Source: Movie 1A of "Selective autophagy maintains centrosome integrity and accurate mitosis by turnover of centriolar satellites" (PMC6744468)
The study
The authors use siRNA to deplete proteins needed for autophagy, such as ULK1 or ATG7, in cultured human U2OS osteosarcoma cells. They compare centrosomes, spindles and chromosomes with those of cells given control siRNA.

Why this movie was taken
It is the control for live imaging of mitosis. The label siSCR marks control, non-targeting siRNA. The cells stably express H2B-GFP (green, histone, so chromatin) and mRFP-α-tubulin (red, microtubules). There is one panel with both colours merged. Z-stacks were taken on a fluorescence microscope with a ×40 objective every 5 min, starting 48 h after the first siRNA treatment, then deconvolved and projected. The printed clock runs from -10 to 75 min, and the paper gives times relative to nuclear envelope breakdown (NEBD). The movie has 18 frames. Scale bar 10 µm. Movies 1A and 1B are cited together; the paper does not say how they differ.

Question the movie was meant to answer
In a control cell, how do the microtubules, spindle poles and chromatin look and change over time before and after NEBD?

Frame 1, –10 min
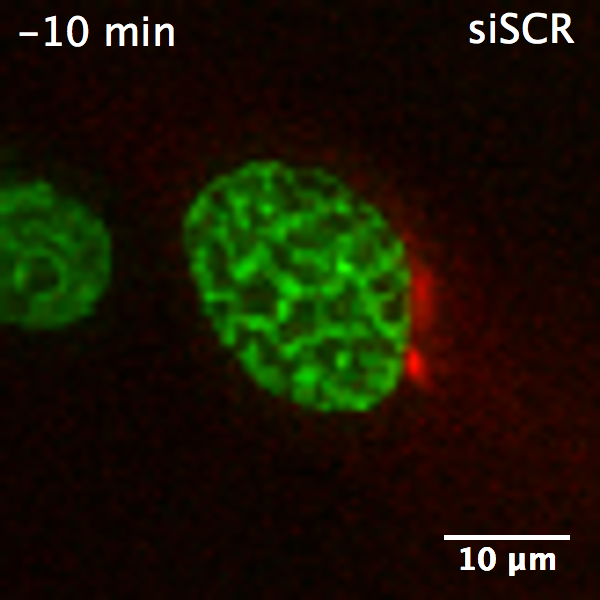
This human U2OS cell is in prophase, preparing to divide. Its chromatin, marked by H2B-GFP, is condensing into thick threads separated by cleared spaces, while the neighbouring nucleus keeps the smoother chromatin of interphase, with a rim around what is probably a nucleolus. The threads still fill a sharply bounded oval about 20 µm long that excludes the tubulin signal, so the nuclear envelope is probably intact, in keeping with a clock that sets breakdown at 0.

mRFP-α-tubulin is concentrated against one flank of the nucleus, in a compact focus and a broader, more diffuse patch roughly 5–6 µm away. These are probably the two duplicated centrosomes with their microtubule asters, beginning to separate; with no centrosome marker, tubulin shows them only indirectly, and the diffuse one may lie partly out of focus.

In dividing human cells generally, centrosomes recruit γ-tubulin before mitosis, nucleate more microtubules and are pushed apart by motors such as Eg5. Once the envelope breaks down, microtubules capture kinetochores and a two-poled spindle aligns the chromosomes before anaphase. Extra or fragmented centrosomes can add poles and missegregate chromosomes. This autophagy-competent control therefore sets the baseline for pole number, spindle shape and timing against which ULK1- or ATG7-depleted cells can be judged.

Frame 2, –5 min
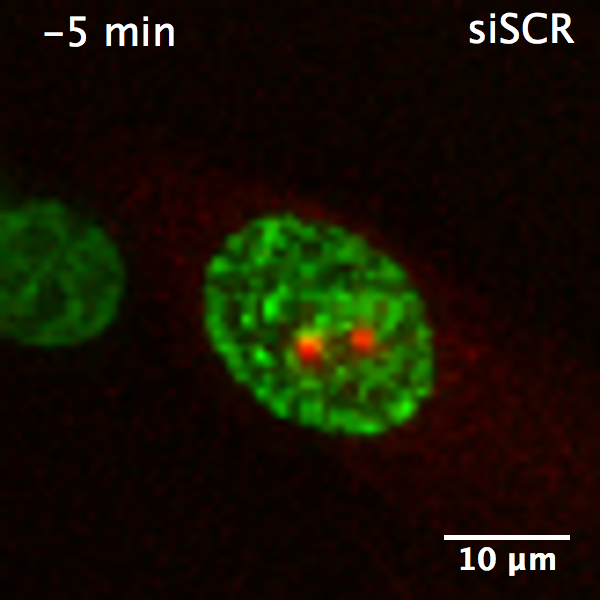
The cell is still in prophase, but its two microtubule-organising centres have shifted from the flank of the nucleus to a position over its face. mRFP-α-tubulin now marks two compact foci of similar size, which strengthens the reading of two centrosomes and suggests that the earlier diffuse patch was one of them, blurred or seen obliquely. They lie about 4 µm apart, no farther than before, so this projection shows relocation without measurable further separation; distance in depth is lost.

The foci are probably above or below the nucleus rather than inside it: H2B-GFP chromatin keeps its sharp oval border, and dim cytoplasmic tubulin is still largely kept out of the oval, consistent with a closed envelope. In other U2OS cells, centrosomes mostly sit beneath the flat nucleus before breakdown, brought there by dynein on the envelope together with microtubules and perinuclear actin [PMC7262599]. That could have moved them here, although the nucleus may instead have rolled. The cell body is still long and spread, so rounding has not visibly begun. The chromatin looks more broken into short, dense segments, consistent with continuing condensation.

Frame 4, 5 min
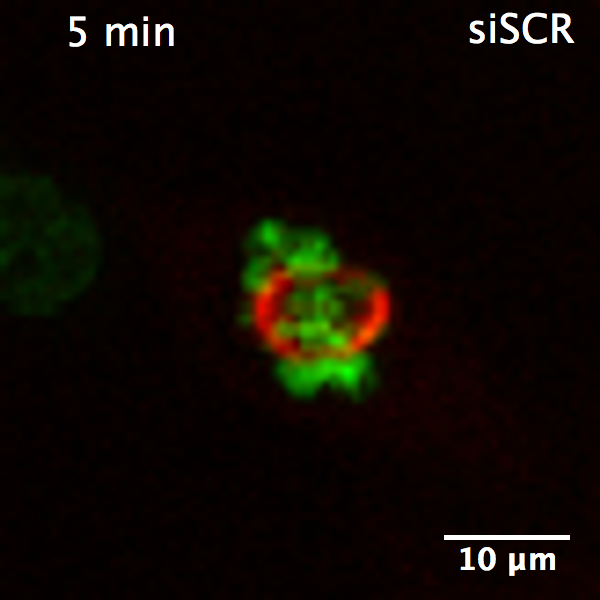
The cell has entered prometaphase and built a two-sided spindle within about 5 min of envelope breakdown. At clock 0 the chromosomes were thicker and the nuclear outline patchier, and dim tubulin, kept out of the nucleus until then, had become brighter inside the oval than around it. That is what an opened envelope would allow. The two tubulin foci had grown but were still about 4 µm apart. By 5 min mRFP-α-tubulin forms two facing arcs 8–9 µm apart, so most of the visible pole separation came after breakdown, probably through Eg5 sliding antiparallel microtubules apart.

H2B-GFP chromatin has drawn in around the spindle, with dense masses flanking its middle and fainter chromatin between them. This could be a prometaphase rosette seen partly edge-on, an arrangement known from other cells in which kinetochores attach to the sides of microtubules [PMC5832872]. Alignment is incomplete: one cluster extends toward a pole. The broad arcs show two opposed ends, but cannot count centrosomes.

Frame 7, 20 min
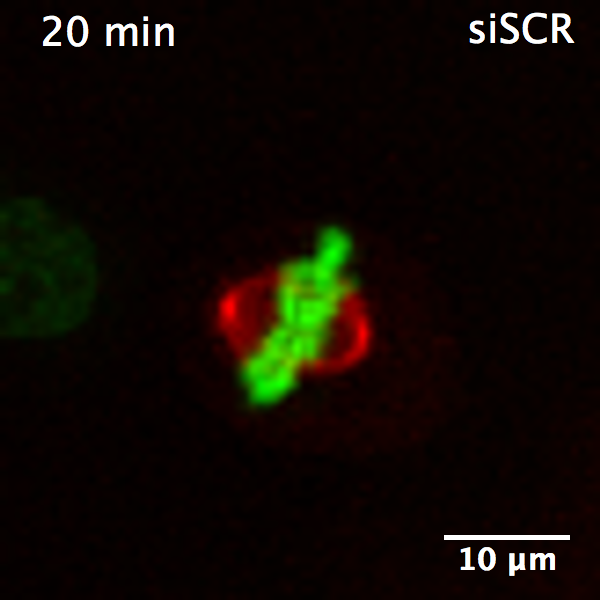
The chromosomes have congressed to the spindle equator, taking this control cell to metaphase or its threshold. Most of this was fast: by 10 min the H2B-GFP masses, including the cluster that reached toward a pole, had joined one band. The band then kept about the same width, and at 15 min chromatin still jutted from its faces, but none is visible at either pole. This probably reflects CENP-E carrying peripheral chromosomes inward and both sister kinetochores becoming attached to opposite poles.

The cell has been rounding up around the spindle: the dim tubulin in its cytoplasm outlined a spindle-shaped body about 39 µm long at 5 min and an almost round one about 24 µm long now. In other cells, cortical actomyosin and loss of adhesion drive this. The mRFP-α-tubulin spindle stays bipolar, lengthening by 1.5–2 µm to about 10–10.5 µm. One pole is now a compact focus and the other a broad arc, either because dynein and NuMA have gathered minus ends there or because the poles lie at different depths.

Between 15 and 20 min the plate swung by about 24°, but the line between the poles turned by less than 10° in projection. The plate now slants across the spindle, so chromosome shifts or a tilt in depth must contribute as well as any rotation of the whole spindle. The plate is still uneven and the chromatids have not separated, so the spindle checkpoint may still be delaying anaphase.

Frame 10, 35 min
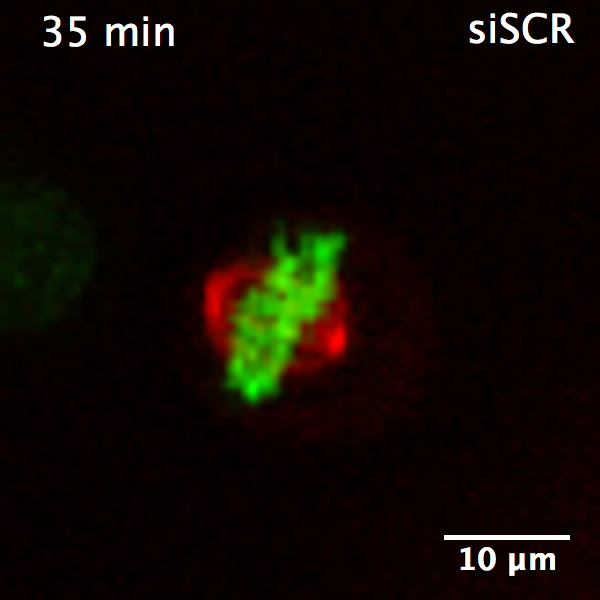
The cell is holding its chromosomes in metaphase on a bipolar spindle. Between 20 and 30 min the plate keeps its length and its place between the poles, but chromatin protruding from one face at 25 min suggests that some chromosomes were still shifting. The spindle checkpoint probably still restrains the APC/C, keeping cohesin intact.

By 35 min the H2B-GFP plate has broadened to about 6 µm, with a coarse texture and a forked end. This could be the first separation of sister chromatids, but no clear gap divides them. The pole-to-pole distance is about 10 µm, no longer than before, so there is no anaphase spindle elongation. A plate tipped in depth would also look wider and bring the poles closer in projection.

The compact mRFP-α-tubulin focus is now at the opposite pole, while the formerly compact one looks broad. An exchange of this kind favours spindle tilt and depth over lasting focusing of one pole by dynein and NuMA. The cell body is now fully rounded, at about 21 µm across.

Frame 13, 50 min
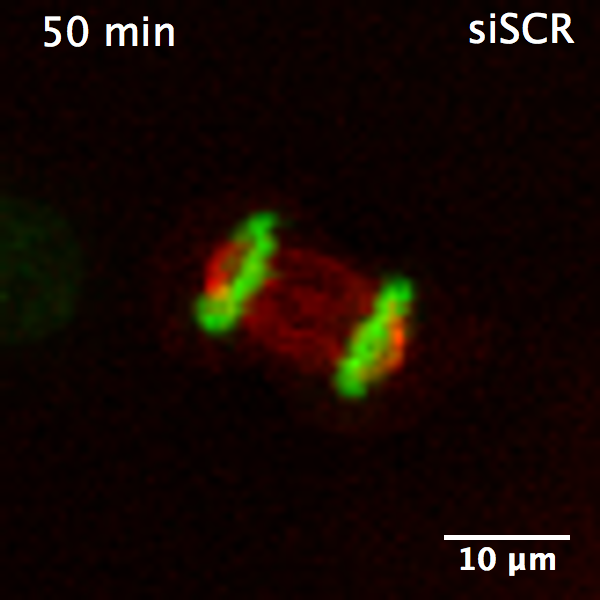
The cell is now in late anaphase, its sister chromatids segregated into two sets. H2B-GFP marks two parallel bars of similar length about 12 µm apart, with no lagging chromosome or bridge visible between them. The APC/C has therefore probably been released from the checkpoint, letting separase cleave cohesin. The chromatin was still one plate at 40 min, so the broadening at 35 min was probably tilt, not sister separation. At 45 min it was broad and hollow while the poles stood about 1.5 µm farther apart. Tipping alone would shorten the spindle in projection, so this was probably early anaphase. Most separation came in the next 5 min.

Both anaphase movements contributed. Each chromatid set now lies within about 2 µm of its pole, consistent with shortening kinetochore fibres (anaphase A), while the poles have moved from about 10 to 15 µm apart (anaphase B). Faint mRFP-α-tubulin fibres span the gap, probably antiparallel midzone microtubules, which PRC1 bundles in other human cells.

Cytokinesis has already begun: the dim cytoplasmic tubulin, a round body about 20 µm across at 45 min, is now elongated and indented between the chromatid sets, more deeply on one side. Its middle is about 12–13 µm wide, consistent with a cleavage furrow starting to close.

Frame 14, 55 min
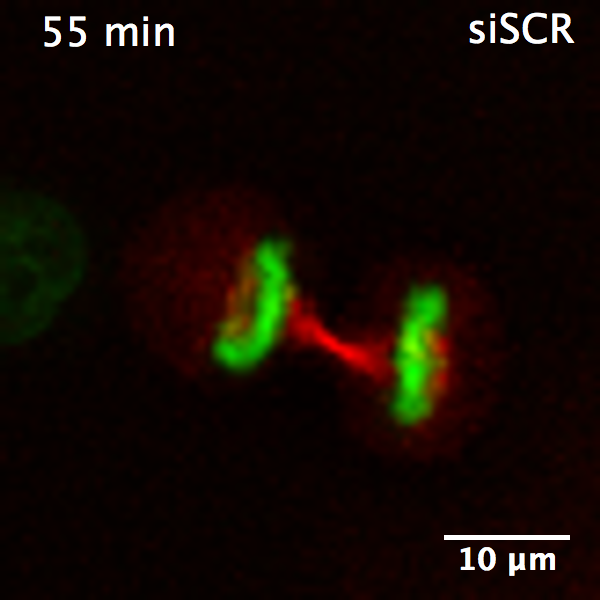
The cell is now in telophase and cytokinesis: its cleavage furrow, already indenting the cell at 50 min, has closed most of the remaining way. The dim cytoplasmic tubulin has divided into two rounded lobes, and the waist between them has narrowed from about 12–13 to 4 µm. mRFP-α-tubulin, which spanned the midzone as a loose array 8–9 µm wide, now forms one bright bundle only 1–2 µm across at its waist. The membrane is unlabelled, but this fits an actomyosin ring, activated by RhoA in other human cells, squeezing midzone microtubules together while PRC1 and centralspindlin bundle them. The bundle still joins the daughters, so abscission has not occurred.

Separation has slowed: the chromatid sets are only 1–2 µm farther apart, at about 13 µm. Polar tubulin has dimmed relative to the surrounding cytoplasm, probably as kinetochore fibres disassemble after CDK1 activity falls. H2B-GFP chromatin remains compact, with one set curving around its pole, and no chromatin bridge is evident along the bundle.

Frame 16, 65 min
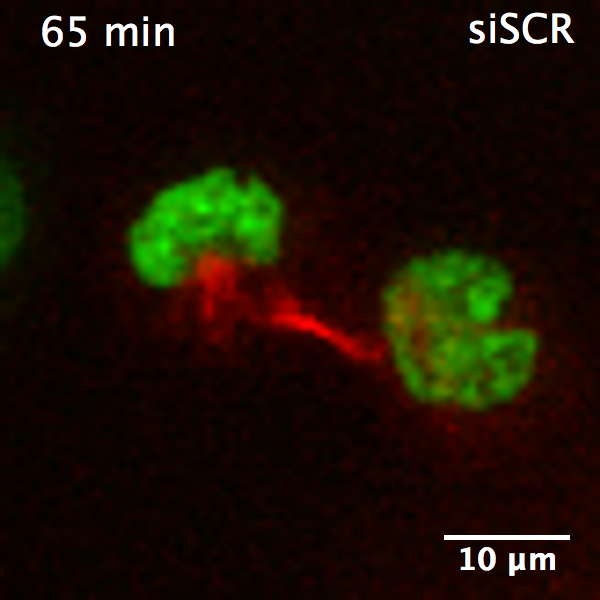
The daughters are leaving mitosis: their chromatin is reopening into interphase-like nuclei while a microtubule bridge still joins them. The compact H2B-GFP bars at 55 min became rounded discs by 60 min and are now dimmer, mottled nuclei about 12–14 µm long. Part of this widening is discs turning face-on, but the new texture supports decondensation, probably driven by dephosphorylation after CDK1 loss and nuclear import through a re-formed envelope. The notched, kidney-like shapes fit chromatin reassembling around each former pole.

The sets moved apart from about 13 to 16 and then 22 µm, probably as the daughters respread and crawled away, since the spindle is gone; their rounded tubulin outlines at 60 min have flattened and spread by now.

Tubulin foci now face the bridge in both daughters. In one, the concavity and its focus have turned together, so nucleus and centrosome probably rolled as one. In the sister, the tubulin that lay near the notch at 60 min now lies about 4–5 µm off-centre toward the bridge, while the notch still faces away, so there the centrosome probably moved over the nucleus by itself. In other mammalian cells, centrioles and their tubulin foci also travel along the new nuclear envelope, usually toward the bridge [PMC2893098].

The bridge is still about 10 µm long, with no clear break, and contains no visible chromatin, so abscission is still pending.

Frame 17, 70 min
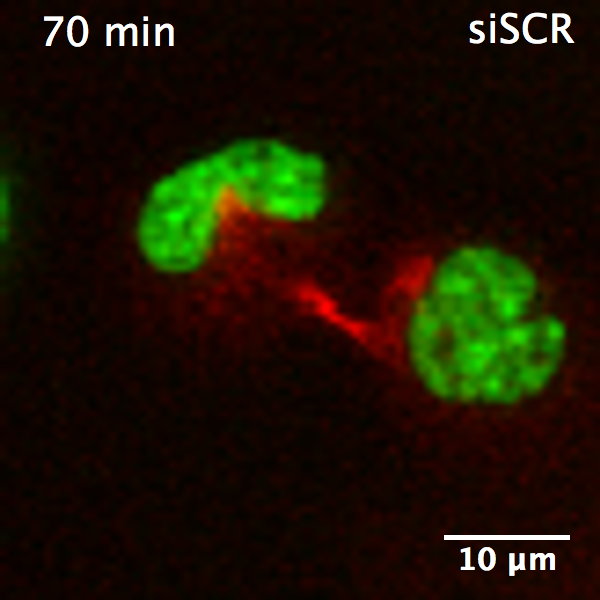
The daughters are settling into early interphase arrangements while staying joined. Their nuclei are about 23 µm apart, only about 1 µm more than at 65 min, so the rapid separation is over. The mRFP-α-tubulin bridge keeps its length of about 10 µm, with its brightest part in the middle and microtubules running from one end to the tubulin focus of the nearer daughter. The bundle therefore appears stable rather than being dismantled. A slight kink may mean reduced tension, but no clear break shows abscission.

In one daughter, the tubulin focus sits deeper in the concavity as the nucleus lengthens from about 14 to 17 µm and bends around it. In the other, the tubulin that overlay the bridge-facing edge of the nucleus is now a compact focus beside it, still facing the sister, while the notch still faces away. This supports a centrosome that moves independently of the nucleus in that daughter.

H2B-GFP chromatin is finely mottled with smoother borders, fitting continued decondensation; one dark pocket may be a re-forming nucleolus.

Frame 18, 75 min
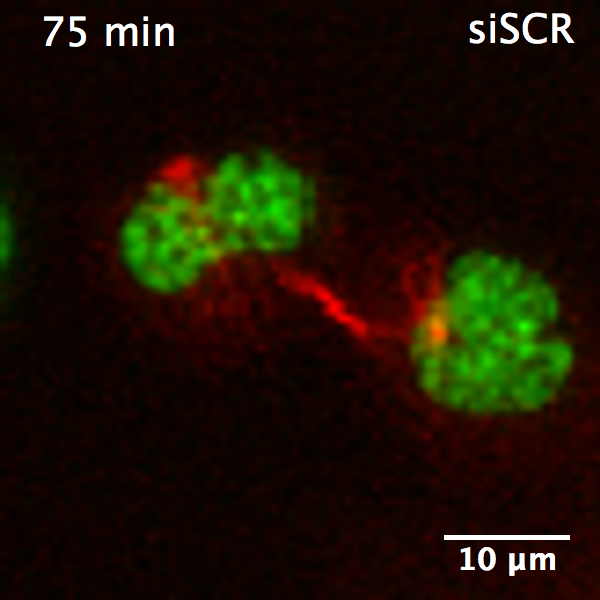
The daughters are still reorganising their microtubules while they stay joined. In one, the main mRFP-α-tubulin focus has left the bridge-facing concavity and now sits about 5 µm away, on the far side of the nucleus. Its nucleus has changed from a bent rod to two lobes with a narrow waist, and a streak of tubulin runs from the focus across that waist toward the bridge. The centrosome probably crossed over or under the waist, pulled by dynein and trailing microtubules, although the nucleus may have rolled or another microtubule cluster brightened. In the sister, the focus has shifted about 4 µm onto the nuclear edge, still on the bridge side, and is joined to the bridge end by microtubules. Neither fits a steady approach to the midbody, which in other mammalian cells is seen only occasionally and depends on the cell line [PMC2893098].

The bridge is still about 10 µm long and kinked, as at 70 min, and the nuclei are about 24 µm apart. No break is clear, so abscission remains pending. H2B-GFP chromatin is still finely mottled, without obvious micronuclei.

This control thus showed a bipolar spindle and two cleanly separated chromatin sets by 50 min after NEBD.

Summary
A dividing cell condenses its chromatin, builds a bipolar microtubule spindle, separates sister chromatids and rebuilds two nuclei. This control U2OS cell was in prophase at –10 and –5 min, with H2B-GFP chromatin in threads inside a sharp oval and two tubulin foci beside, then over, the nucleus. By 0 dim tubulin had entered the oval, marking envelope breakdown. By 5 min the poles stood 8–9 µm apart, with chromosomes around the spindle. Chromosomes joined one band by 10 min and formed an uneven plate by 20 min, which persisted to 40 min, probably until the spindle checkpoint was satisfied; meanwhile the elongated cell rounded up. Anaphase probably began between 40 and 45 min; at 50 min two chromatin bars lay about 12 µm apart, near poles about 15 µm apart, so chromatids moved poleward and the spindle elongated. The cell was already indented at 50 min, and by 55 min its waist was about 4 µm wide around a narrow midzone bundle. From 60 to 75 min chromatin decondensed and microtubules reorganised, while a tubulin bridge of steady length, about 10 µm, still linked the daughters.

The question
Before NEBD (–10 and –5 min), chromatin condenses within a closed-looking nucleus, and microtubules gather at two foci about 4–6 µm apart. After NEBD, they form a bipolar spindle (5 min) that aligns chromosomes (10–40 min), segregates two chromatin sets without visible bridges or laggards (50 min), and leaves an intercellular bridge (55–75 min). No extra pole is visible. The movie clearly answers the question for the sequence and overall bipolarity of this one cell, but only partly for the poles: tubulin marks them indirectly, projection hides depth, and 5-min sampling blurs NEBD and anaphase onset. Movie 1B shows the tubulin channel of this same cell, so it adds no second control. Typical control timing, and any effect of autophagy loss, need other cells.

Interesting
Pole separation came mostly after NEBD: about 4 µm at 0, 8–9 µm at 5 min. Other U2OS cells often reach about 10 µm before NEBD [PMC7262599], so this cell may rely more on the prometaphase separation pathway. Confidence is moderate, because poles stacked in depth would look close. Three-dimensional centrin tracking every 30 s, with Eg5 inhibited at or before NEBD, would test it.

The daughter nuclei re-formed with notches (65 min), and one became two-lobed by 75 min. Chromatin curved around its pole at 55 min, so pole-associated microtubules may shape the new nucleus; in other cells, misplaced telophase microtubules go with lobed nuclei [PMC4350100]. The shapes are clear; the cause is uncertain. Imaging lamin and centrin, with brief microtubule depolymerisation in telophase, would test it.

Both daughters' tubulin foci faced the bridge by 65 min, but between 70 and 75 min one moved to the far side of its nucleus while the sister's stayed bridge-facing. Centrioles in other cells also move along the new nuclear envelope, differently in the two daughters [PMC2893098]; whether mother-centriole age matters here is a guess. Confidence is low, since foci may not be centrosomes. Centrin plus a mother-centriole marker, tracked through abscission in many pairs, would test it.

